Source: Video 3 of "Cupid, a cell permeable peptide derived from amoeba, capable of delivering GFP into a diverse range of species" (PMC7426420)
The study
The authors test whether Cupid, a 16-amino-acid sequence found in the Dictyostelium discoideum genome, can carry GFP into living amoeba, mouse, plant and fungal cells. Cupid-GFP is applied in a denatured, non-fluorescent form; green fluorescence requires correctly folded GFP.

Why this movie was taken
It is the fungal test. Wild-type Phycomyces blakesleeanus, strain NRRL 1555(-), was grown into agar; a small block was soaked with 70 µl of 5 µM Cupid-GFP and imaged live by confocal microscopy after about 90 min. The branching tubes are the mycelial network. Single panel, combined overlay: grey is phase/transmitted light, green is GFP fluorescence. Videos 1 and 2 are the phase and green channels separately. No untreated control is shown in this movie. Imaging interval 8 s; total duration is unsure (4 min in the methods, 1 min 42 s in the results), and no clock is visible in the first and last frames. Scale bar 50 µm; X and Y positions are marked along the edges.

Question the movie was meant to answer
Where is green fluorescence found relative to the mycelial network, and does its distribution change over time?

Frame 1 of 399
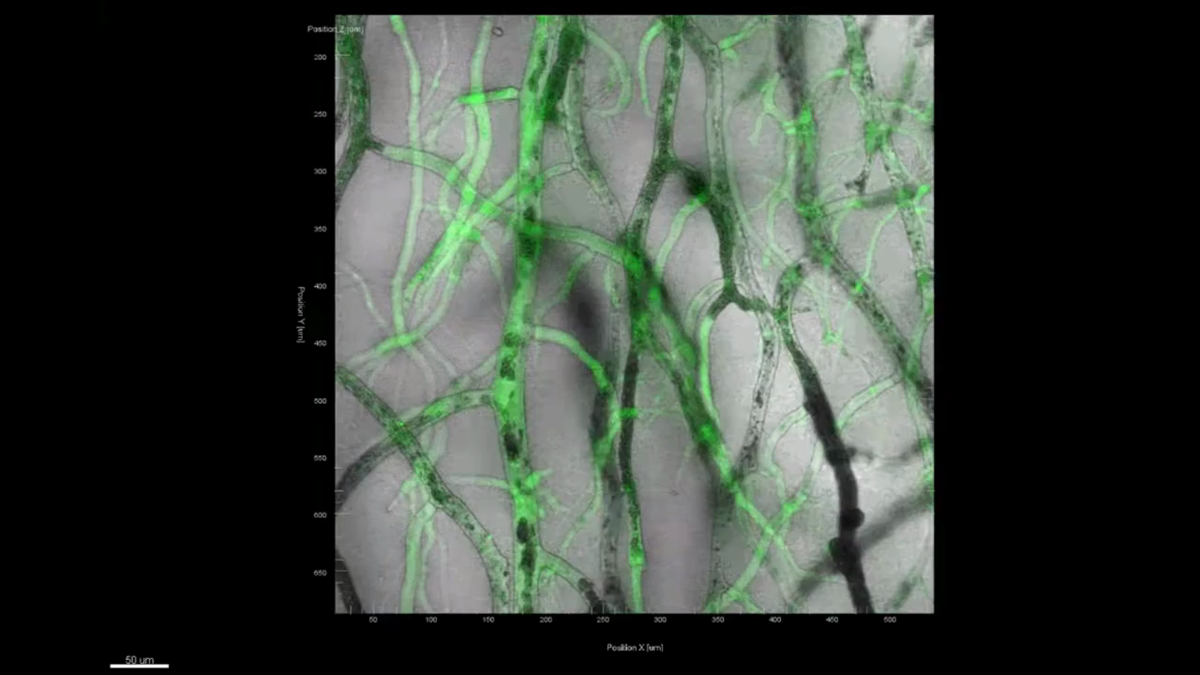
The mycelium of Phycomyces is a branching network of tubular hyphae. In this group of fungi, growing hyphae are largely coenocytic: many nuclei share one cytoplasm with few cross-walls, and streaming carries organelles and nutrients between feeding branches and growing tips. A chitin- and chitosan-rich wall surrounds the plasma membrane, so an external protein must pass both barriers to reach the cytosol. The experiment asks whether Cupid can carry GFP that far. Because the cargo is supplied denatured, GFP signal would report folded protein, probably refolded by the cell's chaperones.

After about 90 minutes of exposure, GFP-channel signal already follows the hyphae, while the agar between them is largely dark. Many fine branches are filled fairly evenly across their width, which fits signal inside the tube better than a coating on the wall. The wide trunk, roughly 25 µm across, holds bright cytoplasm interrupted by dark bodies about 10–35 µm long. These are too large to be single nuclei, and their dense, granular look suggests packed organelles and lipid more than clear vacuoles, although nothing here identifies them. Other hyphae are granular and dim or almost opaque, so uptake, cytoplasmic content or focal depth probably differs among them. Without an untreated control, autofluorescence could contribute, and a single frame cannot show entry or transport.

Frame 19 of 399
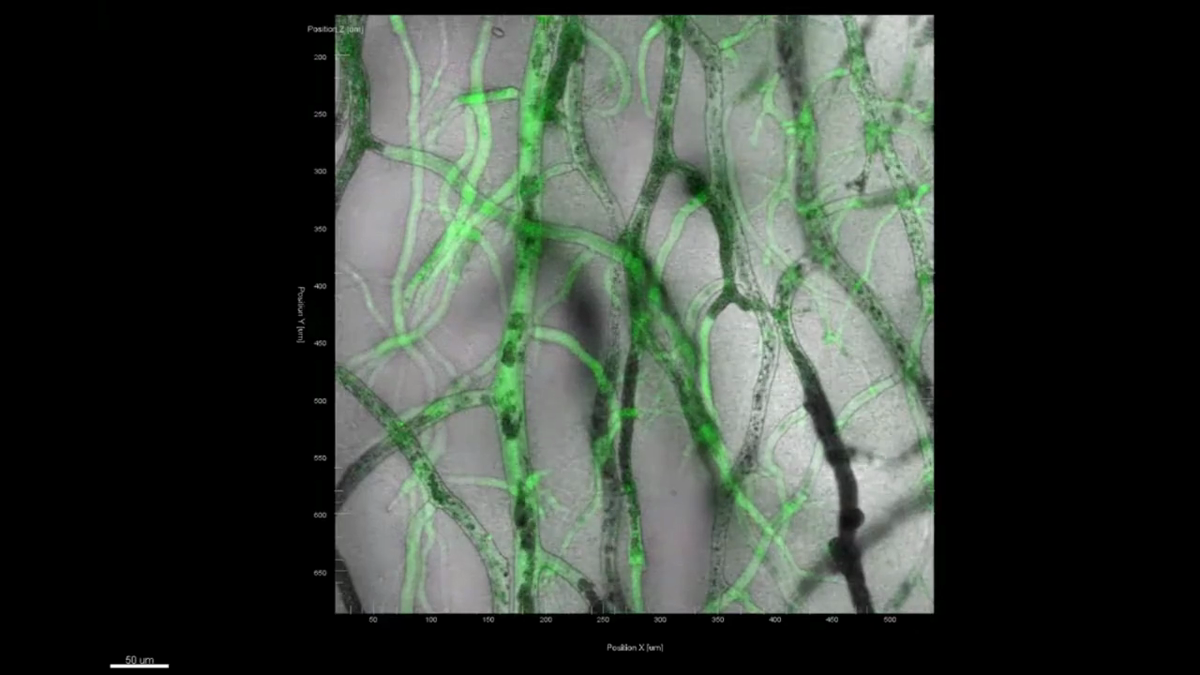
The mycelium is alive, and the wide trunk carries traffic in both directions at once. Its large dark bodies all advance toward the crossing hypha, by roughly 15–20 µm, while walls and side branches stay in place; bodies beyond the crossing move the same way, away from it. Small bodies travel in the opposite direction, mostly along the wall facing away from the swelling's side branch. Granules also shift in the pale, weakly labelled hyphae. Two-way traffic within one hypha is common in mycorrhizal fungi, which share this open, coenocytic plan [PMC11882455]. It means that one pressure-driven push along the tube cannot move everything here; motors on the cytoskeleton or a recirculating flow must contribute. The uncertain timing rules out a speed.

GFP-channel signal fills the space around the shifting bodies, which strengthens the case that much of it lies inside the trunk rather than on its wall. Which hyphae are bright or dim has not visibly changed, so there is movement within hyphae but no evident new uptake or spread of GFP.

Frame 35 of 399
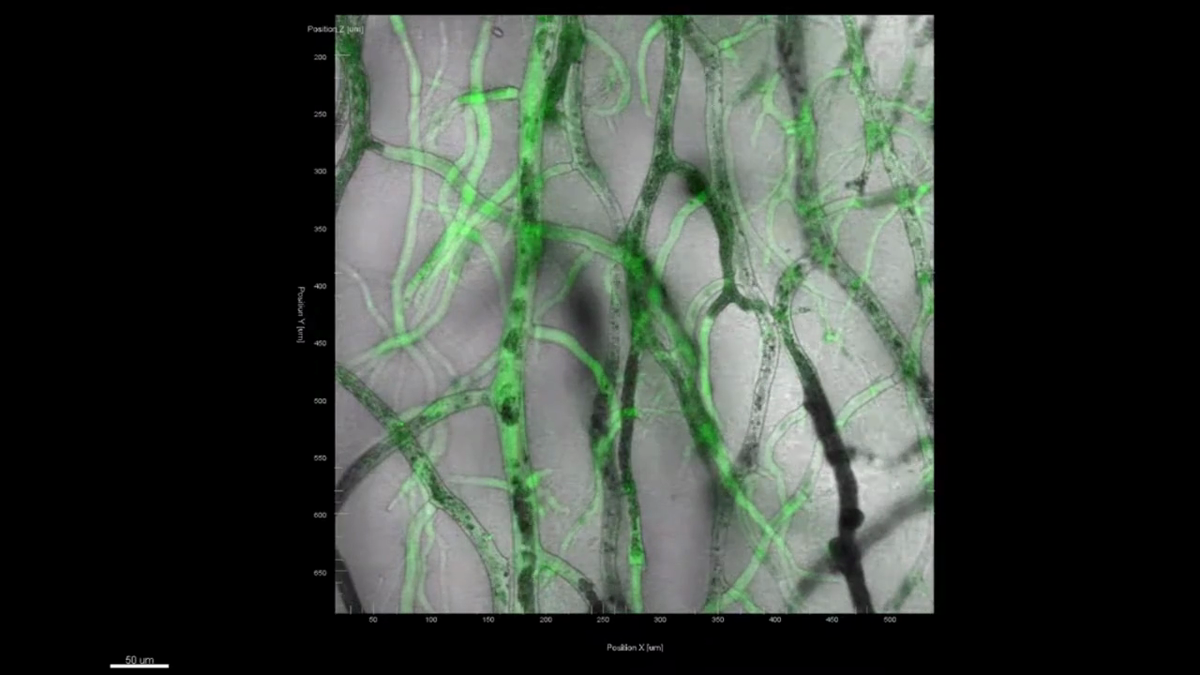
The trunk goes on streaming toward the crossing hypha, and it brings a large organelle cluster up to the swelling beside the side branch. This dark body comes from below, advancing roughly 10 µm over the interval, and the shorter clusters behind it close up into a longer one that advances too. A dark body that had lain above the swelling moves on toward the crossing. Meanwhile a cluster beyond the crossing drifts back along the opposite wall, passing material that is going the other way, so the two-way traffic continues. Granules also shift in the pale hypha on the far side of the network.

GFP-channel signal stays in the same hyphae. The smooth, bright curved hypha keeps an abrupt boundary where it meets the organelle-packed arm of the dark Y-junction, with no visible spread across it. In related fungi, septa or plugs can seal off old or damaged segments, so a barrier is plausible; overlapping tubes could look similar. Such smooth hyphae show no moving granules, so their signal alone does not show that they are living.

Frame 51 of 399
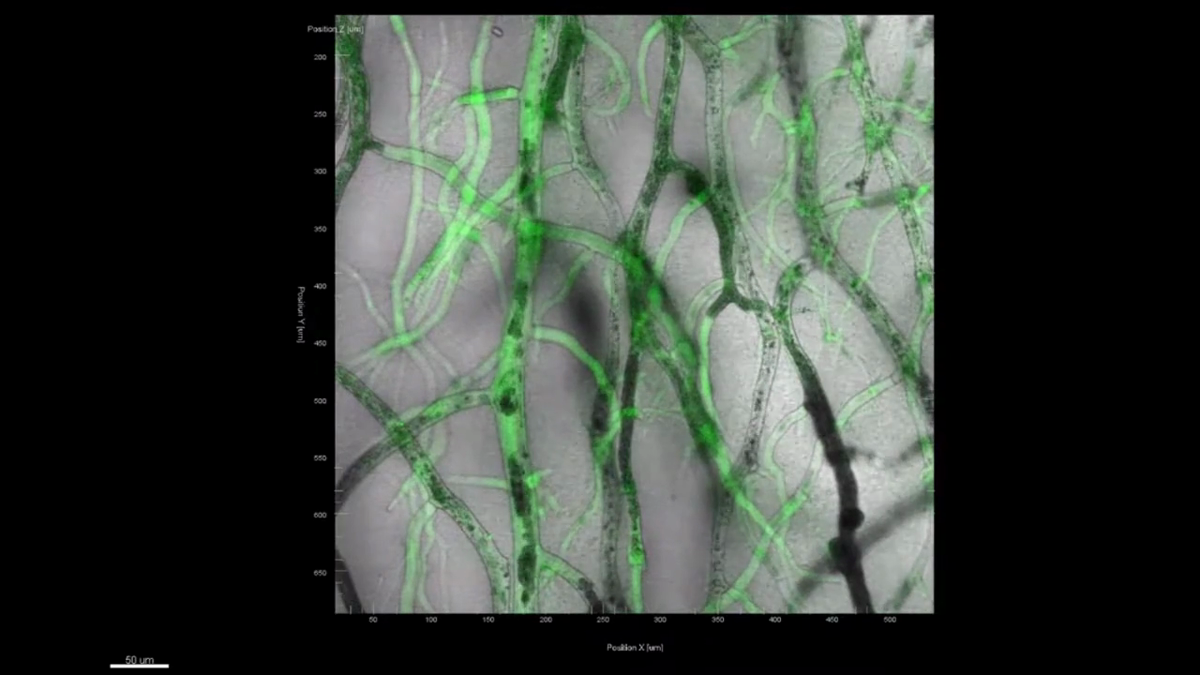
Streaming in the wide trunk slows at the swelling but does not stop. The large dark body creeps another 7–10 µm toward the crossing hypha and is now level with the side branch, while clusters below it, in the narrower tube, advance farther. Slower movement where the tube widens is what a roughly constant throughput would give, so tethering to the cortex or cytoskeleton need not be invoked. Smaller bodies just above the large one thin out as they move on. Small bodies also keep passing the other way along the opposite wall, so the trunk holds two streams.

GFP-channel signal still surrounds this body and fills the trunk between the drifting clusters, consistent with signal in the cytoplasm. The bright and dim hyphae keep their relative brightness, and the sharp boundary in the curved hypha near the Y-junction persists. Mixing of contents therefore continues without visible spread of signal into dim hyphae. If the signal is Cupid-GFP, most entry probably preceded this recording.

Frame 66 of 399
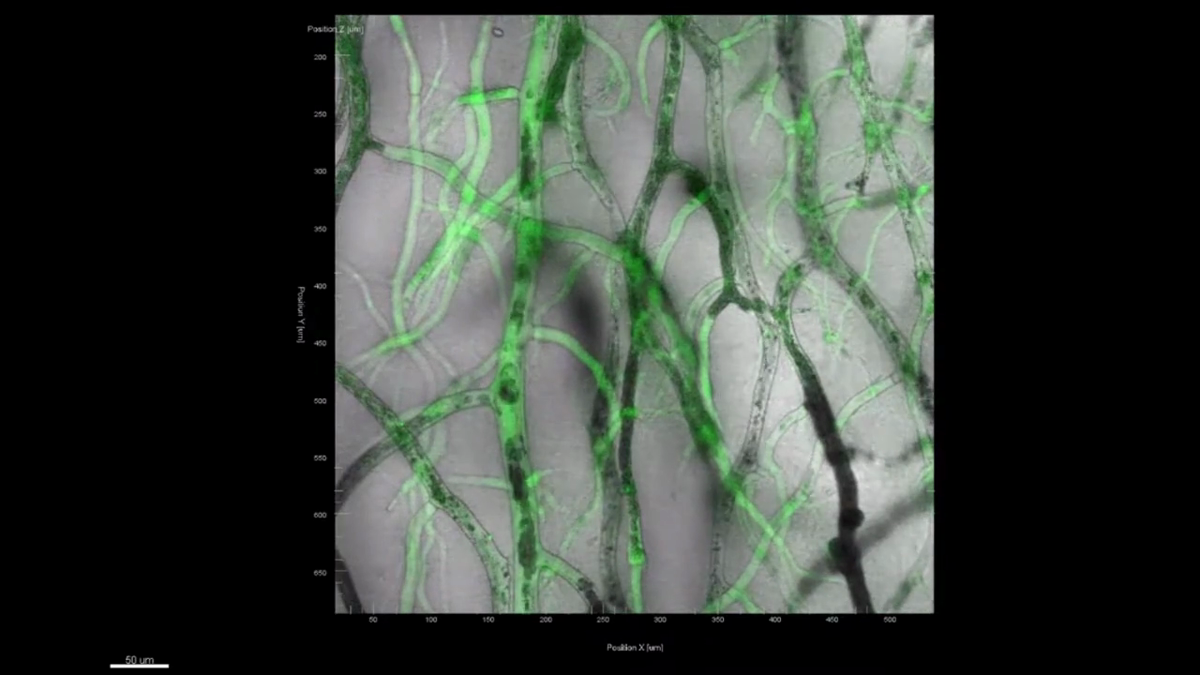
The wide trunk keeps streaming toward the crossing hypha, and the large body at the swelling beside the side branch continues its slow passage. It advances about 10 µm and changes from a compact dark mass to a rounder one with a paler halo, while the trunk walls stay put. Its new shape suggests a deformable or rotating assembly, perhaps organelles and lipid packed together, though a change in its depth within the tube could look similar.

The dark cluster below it also moves nearer the crossing, and beyond the crossing a long cluster moves on in the same direction. Small bodies beside these keep moving the opposite way, so both streams persist. Motors, or a flow that circulates within the tube, could produce this pattern; a simple push along the whole tube could not.

GFP-channel signal still surrounds the displaced body, as expected for signal in the cytoplasm. Hyphae keep their relative brightness, so this motion brings no visible spread of signal through the network.

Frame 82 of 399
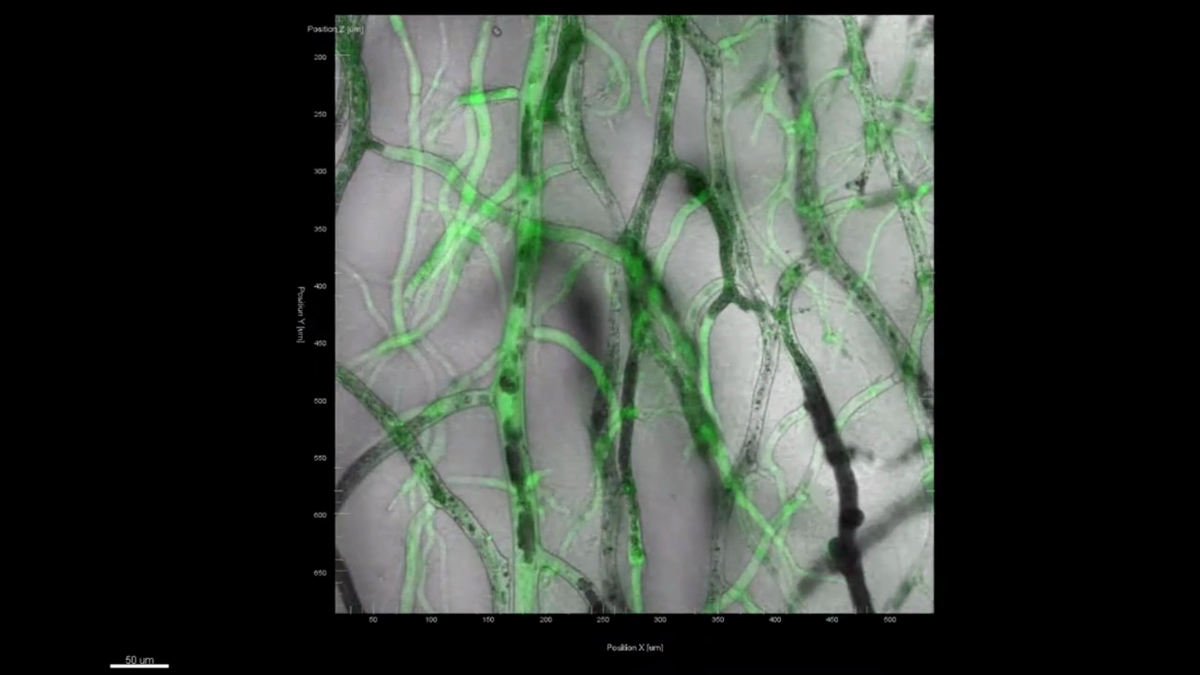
Cytoplasm in the wide trunk is separating into organelle-rich and organelle-poor stretches. Small bodies between the crossing hypha and the large body thin out, leaving a clear zone just above the large body, while dark material lines up nearer the crossing. The clusters farther below look more drawn out, and the lowest stretch, by the lower side branch, also clears.

The large body advances at the same slow pace, roughly 10 µm toward the crossing, and turns compact and dark again with its halo reduced. This reversal favours rotation or a change of depth over lasting remodelling. Clusters in the narrower tube below move faster than it does, as expected if the stream slows where the tube is wider. Small bodies still pass in the opposite direction alongside.

The cleared stretches look uniformly bright in the GFP channel, as expected if signal occupies cytoplasm that the bodies exclude or obscure. This local brightening therefore probably reflects redistribution of contents, not new uptake. Other hyphae show no visible gain in signal.

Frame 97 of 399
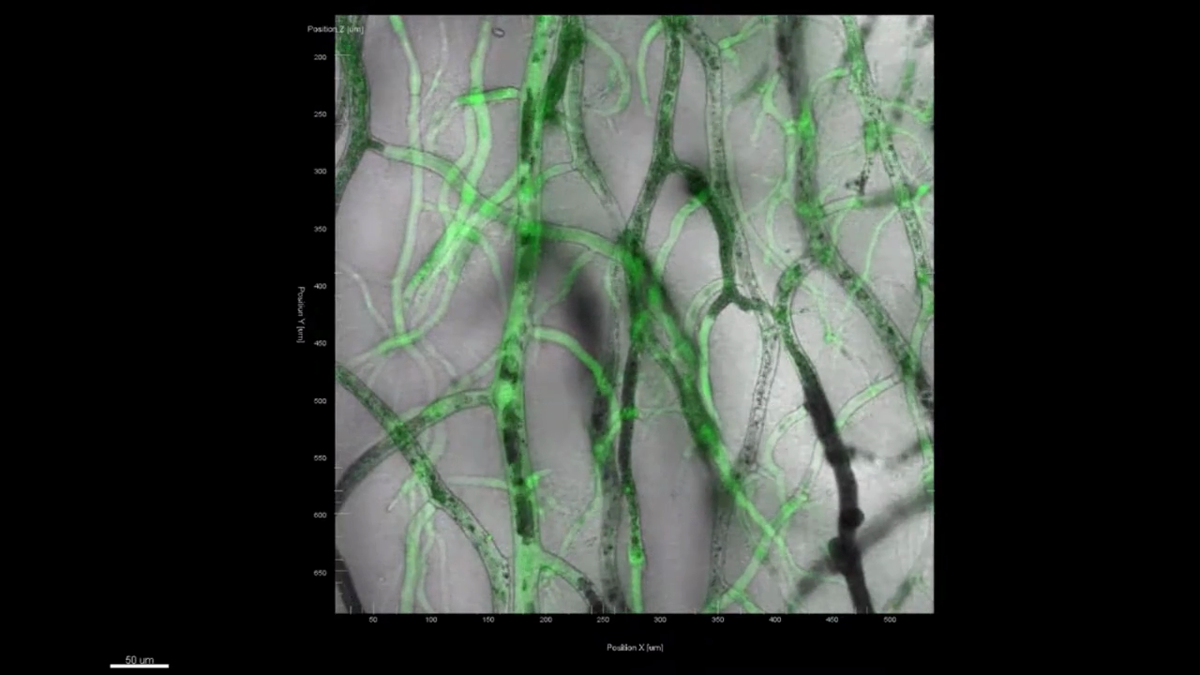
The trunk's large clusters shift along the tube together, as one stream. The large body moves roughly 10 µm toward the crossing hypha and out of the swelling into the narrower tube, and the long dark clusters below follow it. Beyond the crossing, a dark cluster moves farther away in the same direction, leaving clear cytoplasm behind. Such a shared shift suggests that the bodies ride in moving cytoplasm. It is not the whole tube's motion, however: small bodies run the other way along the opposite wall. A pressure difference acting on all the contents would not do that, so motors working along aligned cytoskeletal tracks, or a return flow, probably contribute.

The large body also loses its compact outline and merges visually with smaller material just ahead of it. It may be loosening, turning or overlapping with that material.

GFP-channel signal now fills the vacated swelling, as expected if labelled cytoplasm occupies the space the body left. The neighbouring hyphae show no clear gain, so the signal's local pattern changes with streaming while its distribution across the network stays stable.

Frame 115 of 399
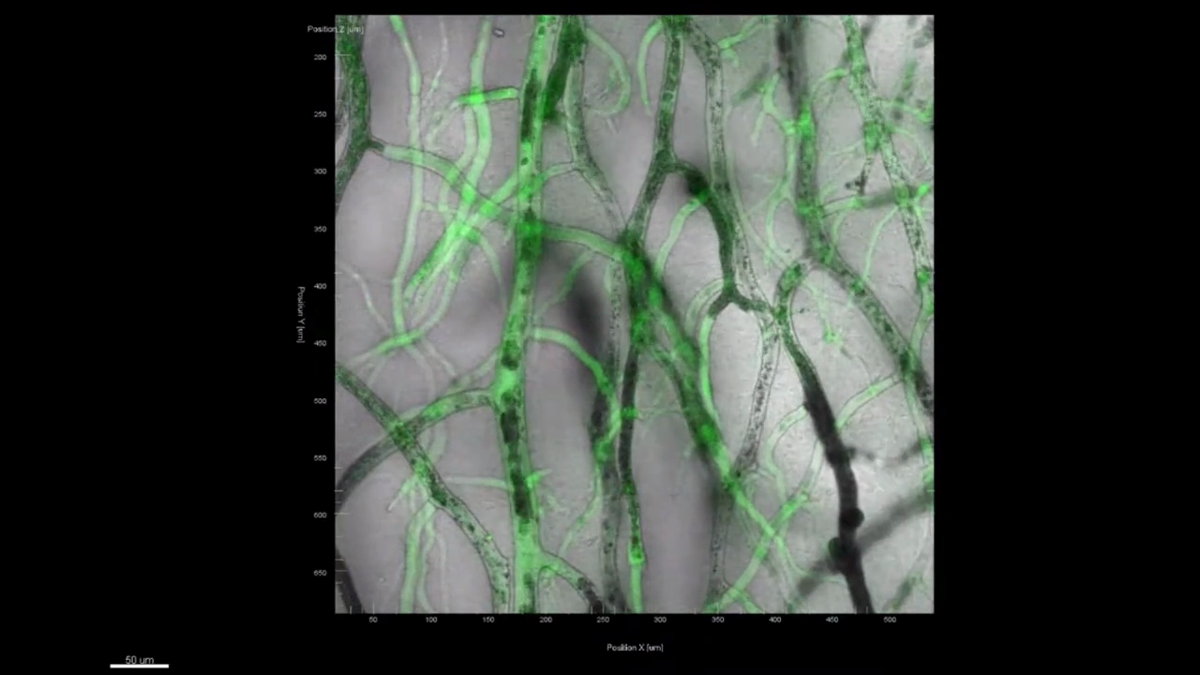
The main stream still carries the trunk's contents toward the crossing hypha, but the train of organelle clusters is bunching as it goes. The rear of the last long cluster advances roughly 20 µm, steadily rather than in a jump, while the cluster ahead of it moves less and the gap between them narrows just below the swelling. The dark body beyond the swelling also moves on. The stream is therefore shared in direction but not in speed: it slows where the tube widens, as a roughly constant throughput would require, and drag on large bodies could add to this. Small bodies still travel the other way beside the train, so this is one of two lanes and not flow of the whole tube.

GFP-channel signal fills the trunk behind the departing cluster and stays strong in the swelling, again as expected for labelled cytoplasm flowing around the bodies.

In a narrower hypha nearby, dark granular contents stop at a small bulge and a smooth, bright segment begins. This boundary stays put, so a septum or plug may separate the two, as it might in the curved hypha. No dim hypha visibly gains signal.

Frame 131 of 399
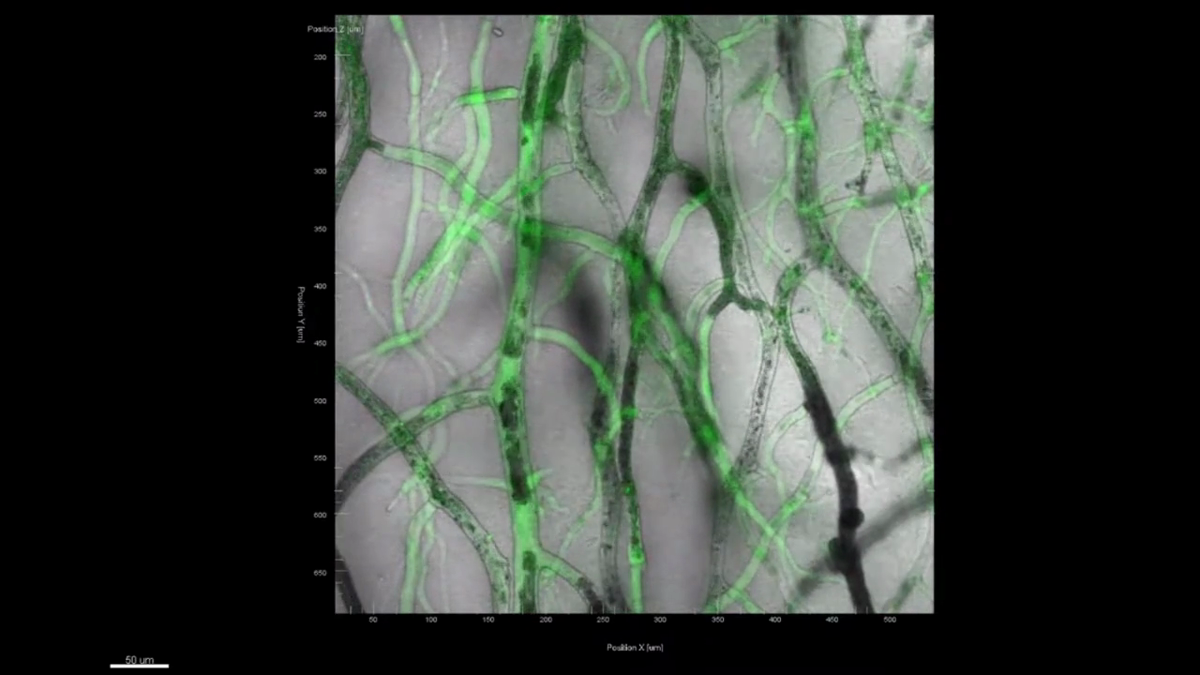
The trunk keeps streaming toward the crossing hypha, and it is being resupplied from behind. The two long clusters below the swelling advance roughly 15–20 µm without jumping, and the leading one now reaches the lower edge of the swelling. The body just beyond moves less, so the bright gap at the swelling shortens. This continues the bunching, as expected where the tube widens and the stream slows.

Behind them, smaller bodies come up to the lower side branch, and a darker cluster now occupies trunk cytoplasm that had been mostly clear there. Beyond the crossing, a long dark cluster moves roughly 15 µm farther away from it in the same direction, so the large bodies form one procession along the whole visible trunk. Small bodies still move back past it along the opposite wall. The procession could be cytoplasm dragged along by motors, or a flow balanced by the return lane.

GFP-channel signal fills the clear stretch between the departing and arriving clusters. The boundary at the small bulge in the narrow hypha holds, and no dim hypha visibly gains signal, so transport rearranges contents without detectable new uptake.

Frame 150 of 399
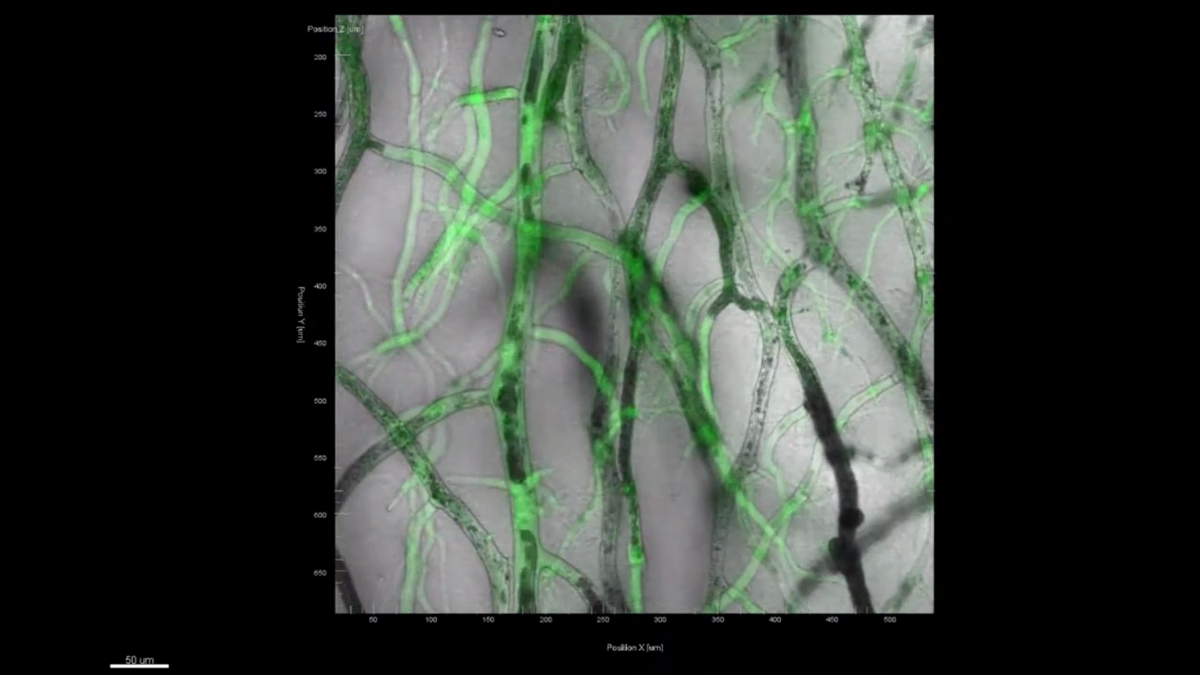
The trunk keeps conveying organelle clusters toward the crossing hypha, and they are still packing together at the swelling. The rear of the two long clusters advances about 20 µm without jumping, while their front moves only about 10 µm, compressing the train and shortening the clear gap ahead. This again fits a stream that slows in the wider tube, so that the contents crowd there, although drag on the large bodies could add to it.

Behind them, the next cluster passes the lower side branch as an elongated, slightly bent body. It follows the train at a similar pace, keeping the clear stretch between them nearly the same length. Beyond the crossing, the long dark cluster moves farther away and smaller bodies arrive behind it, as expected if the stream continues through. Small bodies keep travelling in the opposite direction beside these, so motor-driven or circulating streaming fits better than one pressure push.

GFP-channel signal fills the clear stretches, while the boundary at the bulge in the narrow hypha holds. Signal is being redistributed around moving bodies, with no visible spread into dim hyphae.

